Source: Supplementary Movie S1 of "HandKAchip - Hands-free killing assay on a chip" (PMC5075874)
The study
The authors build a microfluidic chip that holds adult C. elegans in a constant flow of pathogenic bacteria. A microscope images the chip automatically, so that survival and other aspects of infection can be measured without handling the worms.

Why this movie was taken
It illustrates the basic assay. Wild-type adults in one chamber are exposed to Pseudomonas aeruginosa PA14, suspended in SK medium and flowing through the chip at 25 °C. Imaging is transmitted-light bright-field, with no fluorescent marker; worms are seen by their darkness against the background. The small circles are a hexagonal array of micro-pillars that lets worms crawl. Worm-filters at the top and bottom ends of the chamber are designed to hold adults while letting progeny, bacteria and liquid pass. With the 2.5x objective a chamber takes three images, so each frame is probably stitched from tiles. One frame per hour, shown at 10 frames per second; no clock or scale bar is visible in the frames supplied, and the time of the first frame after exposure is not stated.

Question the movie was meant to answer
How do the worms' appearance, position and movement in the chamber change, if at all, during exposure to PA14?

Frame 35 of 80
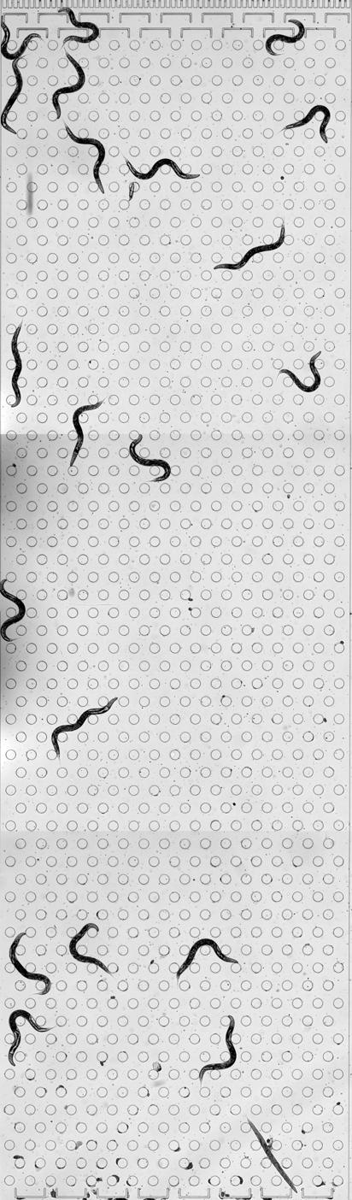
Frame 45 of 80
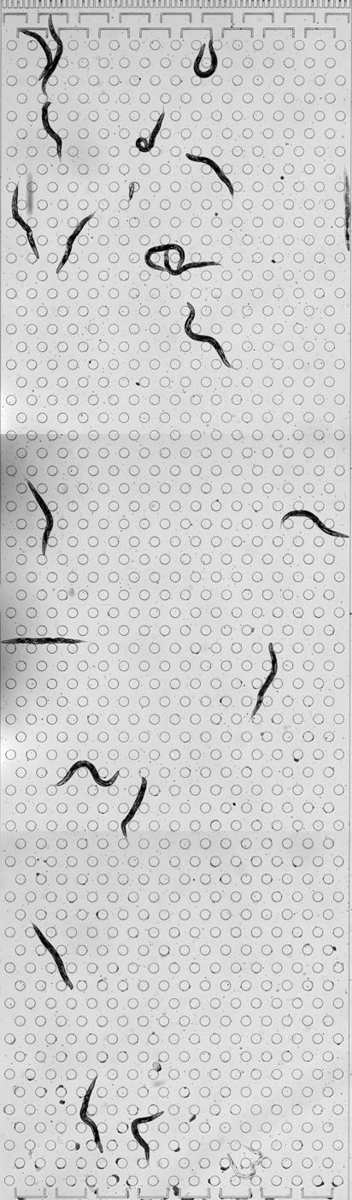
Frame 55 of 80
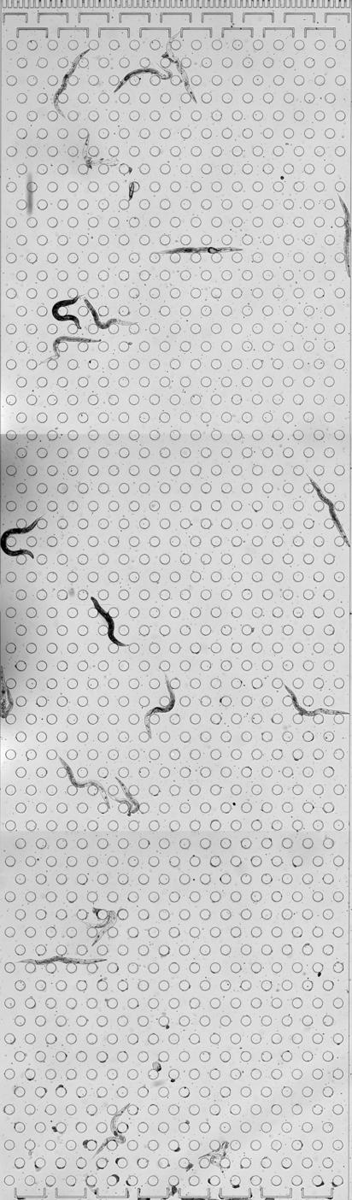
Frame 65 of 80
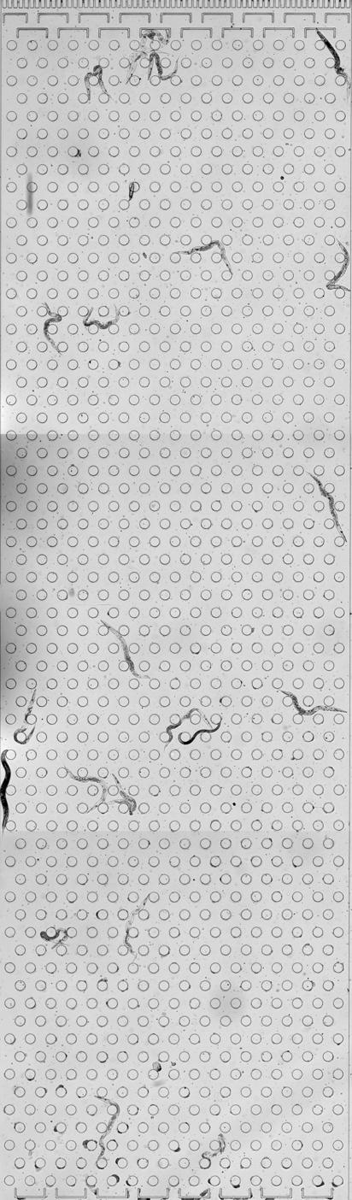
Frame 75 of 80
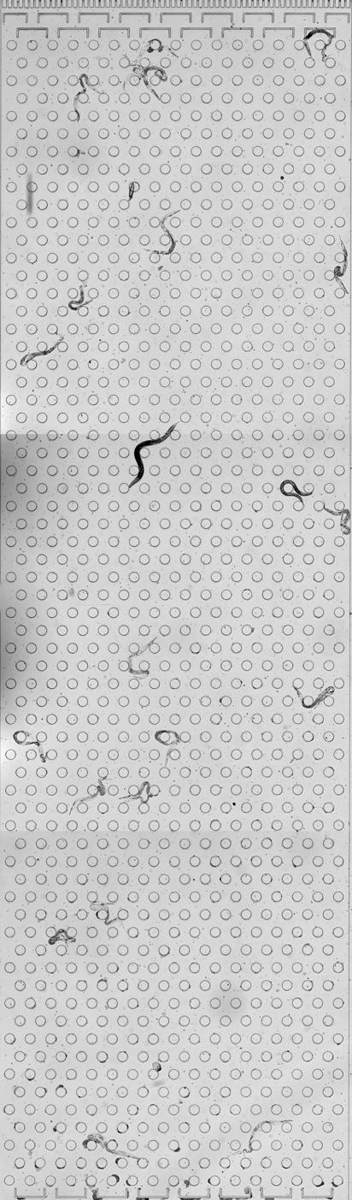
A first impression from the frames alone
One adult apparently contracts while dark, then lies far longer, straight and pale. In the frames, an adult in nearly the same place is dark and gently curved (48), shorter and hooked (50), straighter with tapering ends (52), straight, clearly longer and pale (55), then more transparent (57). The short stage looks roughly a third shorter than the final carcass. Other adults in frames 46-52 are also unusually short or balled while still dark. Known from other work: dying C. elegans undergo a body-wall contraction near organismal death, followed by intestinal necrosis. Inference: infection death here ends with hypercontraction, then loss of muscle tone and release of gut contents within about three hours. Length and opacity could thus give a label-free death time more exact than loss of movement.

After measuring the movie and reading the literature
Infected worms re-lengthen before they turn pale
In five of eight traced deaths, a worm killed by a gut infection was about a third shorter than normal, stretched back towards full length within a few hours while still dark, and only then turned pale.

Worms killed by oxidant, heat or age contract briefly and then regain their length. The first reader suggested that a worm dying of PA14 infection does the same. One limit comes first: the shortening was not securely followed in any single animal. Of eight short bodies traced back an hour, two have a plausible longer predecessor and none a certain one. What the movie shows well is the recovery.

The focal worm is 63 px long in frame 50, 72 in frame 51 and 82 in frame 52, and remains near 82 px as a carcass. The frame-48 body cannot be linked to it, because the place is empty in frame 49. The short stage is about a quarter below the carcass and a third below the live median of 92 px. The carcass is not unusually long. The worm had re-lengthened while dark; opacity fell between frames 53 and 54.

Of eight traced deaths, six show a short stage and five regain at least 75 px while still dark. Their gains of 15-28 px exceed carcass scatter, at most about 7 px for 95% of pairs. One worm paled while still short, and two showed no short stage, though they may have been traced too late. Dark bodies under 65 px number 0 of 256 in frames 1-38 and 14 of 120 in frames 39-57. Fading worms artificially shortens them, so paling cannot cause the lengthening. In Movie S2, two worms together lose about 21% of length in an hour, but identity is assumed, and the next body is already paler, so the order is not confirmed there.

The likeliest explanation is the known death contraction and recovery. Muscle involvement is untested. Short bodies are not wider than live ones (5.75 against 6.1-6.25 px), so loss and regain of volume is a serious rival. Neither gut release nor the time of last movement can be seen in hourly bright-field. Larvae near the focal carcass may have contributed to its paling.

The source paper scores death by opacity and does not report length changes in its text, Methods, Figures 1-5 or supplement text. Size change as a death marker is already published for ageing worms. I found no report under PA14, in title and abstract searches only.

What remains is modest: a likely new example of a known event, and a hint that opacity dates death some hours late, by 2-6 h in six worms. Minute-scale imaging with a muscle calcium reporter would test it.

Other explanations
1) Different animals joined. Applies to frame 48 and to one or more links; hourly gaps allow it. Consistent stepwise lengthening in five cases argues against, but does not exclude it. About 10%.
2) Shrinkage or volume loss of sick or starved worms, later reversed by passive swelling at death. Fits the falling median from frame 43 and the absence of widening; hourly bright-field cannot separate it from contraction. About 13%.
3) Tilt or bending out of focus. The paper says chamber height stops worms crossing, and short bodies look sharp throughout. About 5%.
4) Segmentation bias from paling. Rejected: works in the opposite direction.
5) Hatched larvae inside the mother. Larvae lie at or near the focal body in frames 54-55, after length had recovered; origin untested; could contribute to paling, not to the earlier lengthening.

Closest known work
Nearest: PMC5863043 (opened): death contraction in C. elegans killed by tBOOH or heat and dying of age; muscle-dependent, coupled to intestinal necrosis, followed by recovery of length. Same: short stage then recovery at death. Differs: PA14 infection, hourly bright-field, opacity instead of blue fluorescence. PMC9524676 (opened by passages): gradual decrease then sudden increase of body size used as an automated death marker, so that proposed use is not new. PMC6718543 (passages): death-fluorescence survival assay, infection included by its abstract; no contraction passage found. PMC2895663 (passages): PA14 cytopathology; no shortening found. PMC3720247: abstract only. Left as new: the example under PA14 and its order relative to opacity loss. Searches 15, 26, 35, 36, 39 found no report under PA14 but match titles and abstracts only.

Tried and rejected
Carcass longer than a living worm: rejected (about 75-85 px against 92 px). Lengthening together with paling: rejected in 5 of 8, but (103,314) does pale while short. Fading as the cause of lengthening: rejected. Constant-volume contraction with widening: not seen. Frame 48 as the same animal: not established. Tracing the shortening backwards: only 2 of 8 plausible, none secure. A steady contraction-to-paling interval: withdrawn, lags run 2-6 h. Late carcass lengths not used, since pale bodies are under-segmented.

